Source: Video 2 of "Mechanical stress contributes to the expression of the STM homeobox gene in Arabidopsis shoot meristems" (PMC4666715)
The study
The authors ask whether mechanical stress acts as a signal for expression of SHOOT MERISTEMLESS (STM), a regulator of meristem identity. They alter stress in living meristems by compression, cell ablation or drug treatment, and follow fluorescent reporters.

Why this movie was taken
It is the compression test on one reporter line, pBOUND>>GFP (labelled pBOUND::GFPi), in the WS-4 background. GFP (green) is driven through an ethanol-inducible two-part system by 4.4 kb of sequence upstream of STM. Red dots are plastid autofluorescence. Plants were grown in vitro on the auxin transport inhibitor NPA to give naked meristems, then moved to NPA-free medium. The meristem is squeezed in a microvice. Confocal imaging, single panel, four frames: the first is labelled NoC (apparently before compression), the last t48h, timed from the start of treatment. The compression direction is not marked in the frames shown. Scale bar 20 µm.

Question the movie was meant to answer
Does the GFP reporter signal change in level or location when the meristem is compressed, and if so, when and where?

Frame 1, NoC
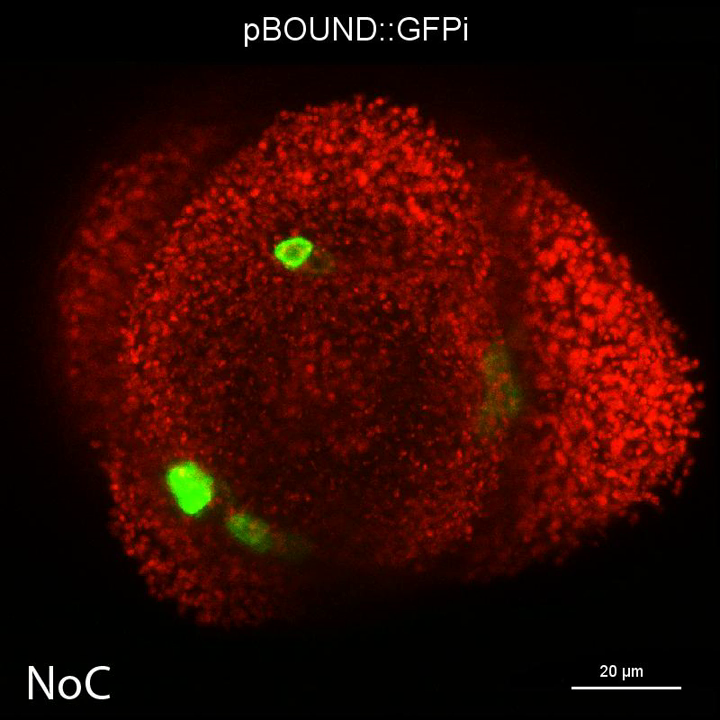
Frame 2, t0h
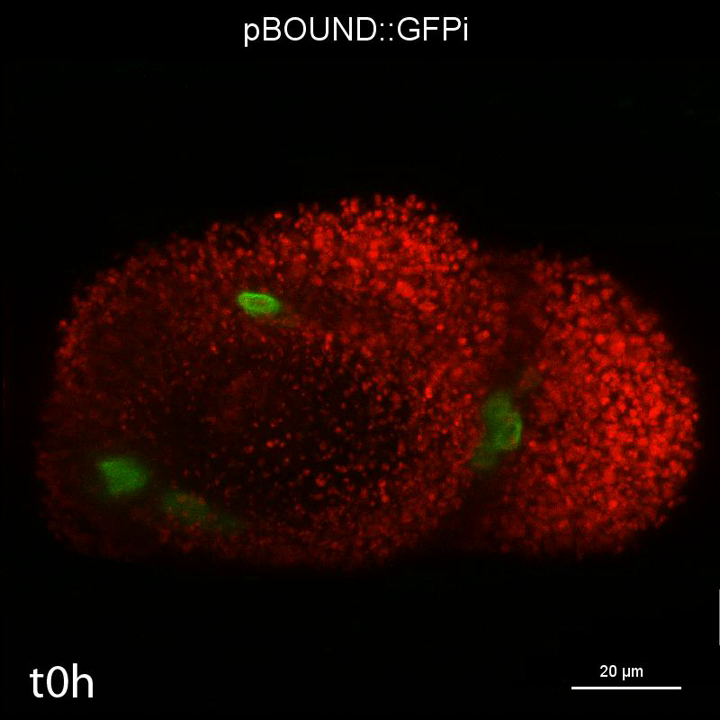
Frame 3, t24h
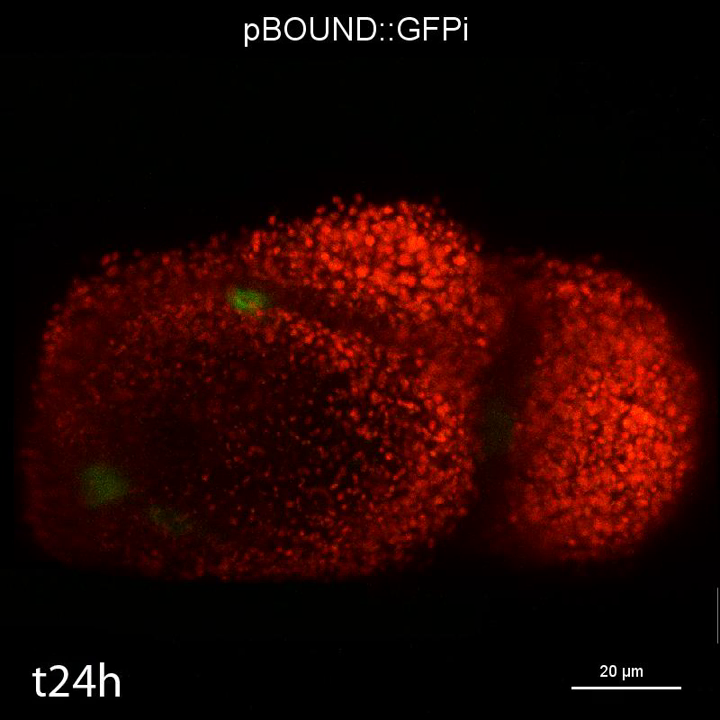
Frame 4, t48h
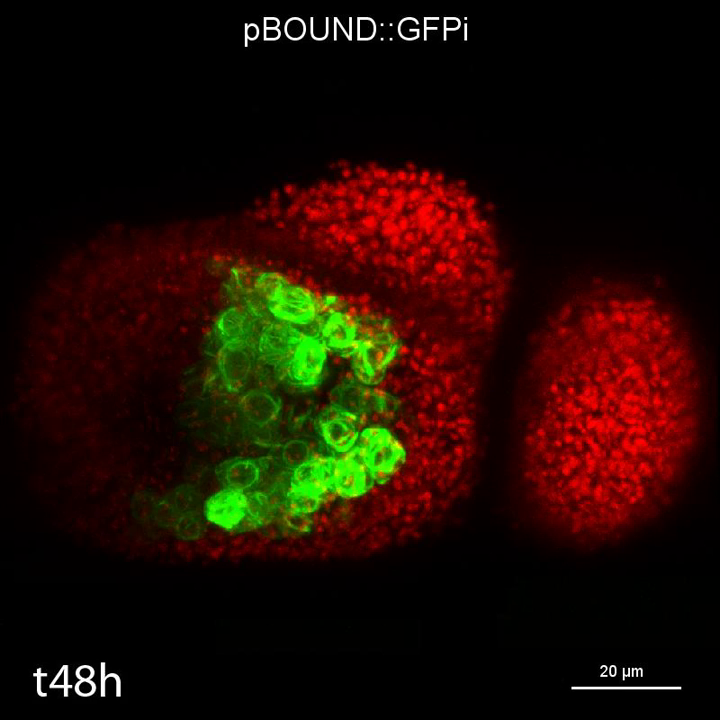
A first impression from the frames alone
A sharp reporter-free band separates the active domain from the oldest crease. Seen: strong GFP stops about 16 to 23 µm short of the crease. The band between contains crisp plastids but no visible GFP, so loss of focus is a poor explanation for this edge. The whole tissue is squeezed, and a boundary response might have been expected to reach the crease. Inference: cells there may lack competence, carry different stress, belong to a different identity zone, or have missed ethanol induction.

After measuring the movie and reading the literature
Reporter-free strip beside crease in squeezed meristem
In one squeezed plant shoot tip, a meristem-gene reporter lights up on the dome by two days but stops about 15 to 24 micrometres short of the groove beside the largest outgrowth, which fits, without proving, the paper's statement that only some meristem cells can respond.

What could not be tested comes first. There is one meristem and one frame, with no stack, stress map, identity marker or inducibility control, so the cause of the dark strip is inferred.

The strip itself is real. In 40 of 40 image rows beside the groove the GFP stops at least 14 µm short, with a median of about 19 µm that hardly changes with threshold. The fall is about 2.7 µm wide, and green beyond 6 µm from the edge is near that expected from plastids alone. Plastids there are as crisp as in the outgrowths, so poor focus is not the reason.

Two things limit it. The groove floor is not imaged at 48 h, so the fate of the reporter cells seen there before, at 0 h and at 24 h is unknown. The green-to-red ratio of plastids drops 5 to 11 fold in the last frame, so weak GFP could be hidden. The strip lacks strong GFP; that is all that is shown.

The likeliest reason is that this reporter can be raised only in part of the dome. After ablation, the same reporter leaves a dark flank in 19 of 19 measured columns of the one other movie of this line. Uncompressed meristems in Fig. 5I and Fig. 7 supplement 3B also carry their GFP inside the rim of the dome. The authors say that STM was never induced at the base after ablation and that isoxaben did not induce this line everywhere, and they explain both by competence and prepattern. A related rule is reported in leaf axils, where REV raises STM in meristematic but not in differentiated cells.

Several results go against a simple version. GFP was present in the groove in all three earlier frames. Another NPA-recovering meristem keeps GFP in old and new boundaries. Undisturbed boundaries show more GFP with more folding. The dark rim is only 5 to 8 µm wide on the blade side, and the match with a plastid-rich shoulder at 24 h was loose. An incipient organ, uneven stress or deeper GFP therefore stay open.

Fig. 5C pictures this meristem without remarking on the strip, and the text on compression reports only induction in 11 meristems. What is left as new is one measured gap, an ordinary example of a limit the authors already state. Their other compressed meristems would show whether it is regular.

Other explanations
1) New boundary with an incipient organ in the band (about 15%). For: new boundaries form within 42 h in an NPA-recovering meristem. Against: no bulge seen; the GFP area is much larger than the boundary section areas plotted, though those are sections, not top views. No organ marker. 2) Different stress in the band (about 10%). For: compression is expected to be uneven (inference). Against: nothing measured; GFP rises with fold angle in undisturbed boundaries, which predicts signal near the crease. 3) Depth or projection (about 10%). For: boundary GFP lies partly below the surface (Fig. 2B; Fig. 7 supp 3B side views), and the crease floor is not imaged. Against: band surface crisp, residual near zero. 4) Weak GFP hidden by settings (about 6%). For: green/red slope falls 5-11 fold. Against: cannot hide strong GFP. 5) Uneven ethanol induction (about 4%). For: no control; methods give one overnight vapour treatment. Against: adjacent crease cells were induced earlier, but that does not show these cells were reached between 24 and 48 h.

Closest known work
PMC4666715 (source, opened): nearest. Same line, limited induction after ablation and isoxaben, competence/prepattern stated. Left as new: only a measured crease-side gap after compression in one pictured meristem. PMC4939941 (opened in passages): REV up-regulates STM in leaf-axil meristematic cells but not in differentiated cells, low STM keeping competence; same idea, different tissue, no compression. PMC5992597 and PMC4577084 (openings in search results only, not opened): STM network and boundary genes, no mechanical test seen there. Laufs 2004 and Deveaux 2003, cited for the line and ethanol system, were not read.

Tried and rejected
Loss of focus in the band (rejected). Bleed-through mistaken for or masking GFP (removed; residual near zero). Threshold choice (gap median moves only 18.6-20.5 µm). Loss of GFP in the crease itself (not claimable: floor not imaged). A fixed-width GFP-free rim all round the dome (rejected: 5-8 µm on the blade side). My earlier claim that the edge lies clearly inside a 25-27 µm shoulder (withdrawn after the row-by-row test). First Video 4 margins were cut by the analysis window and were remeasured. Searches 20-22 and 28-30 found no other description; they cover titles and abstracts only.

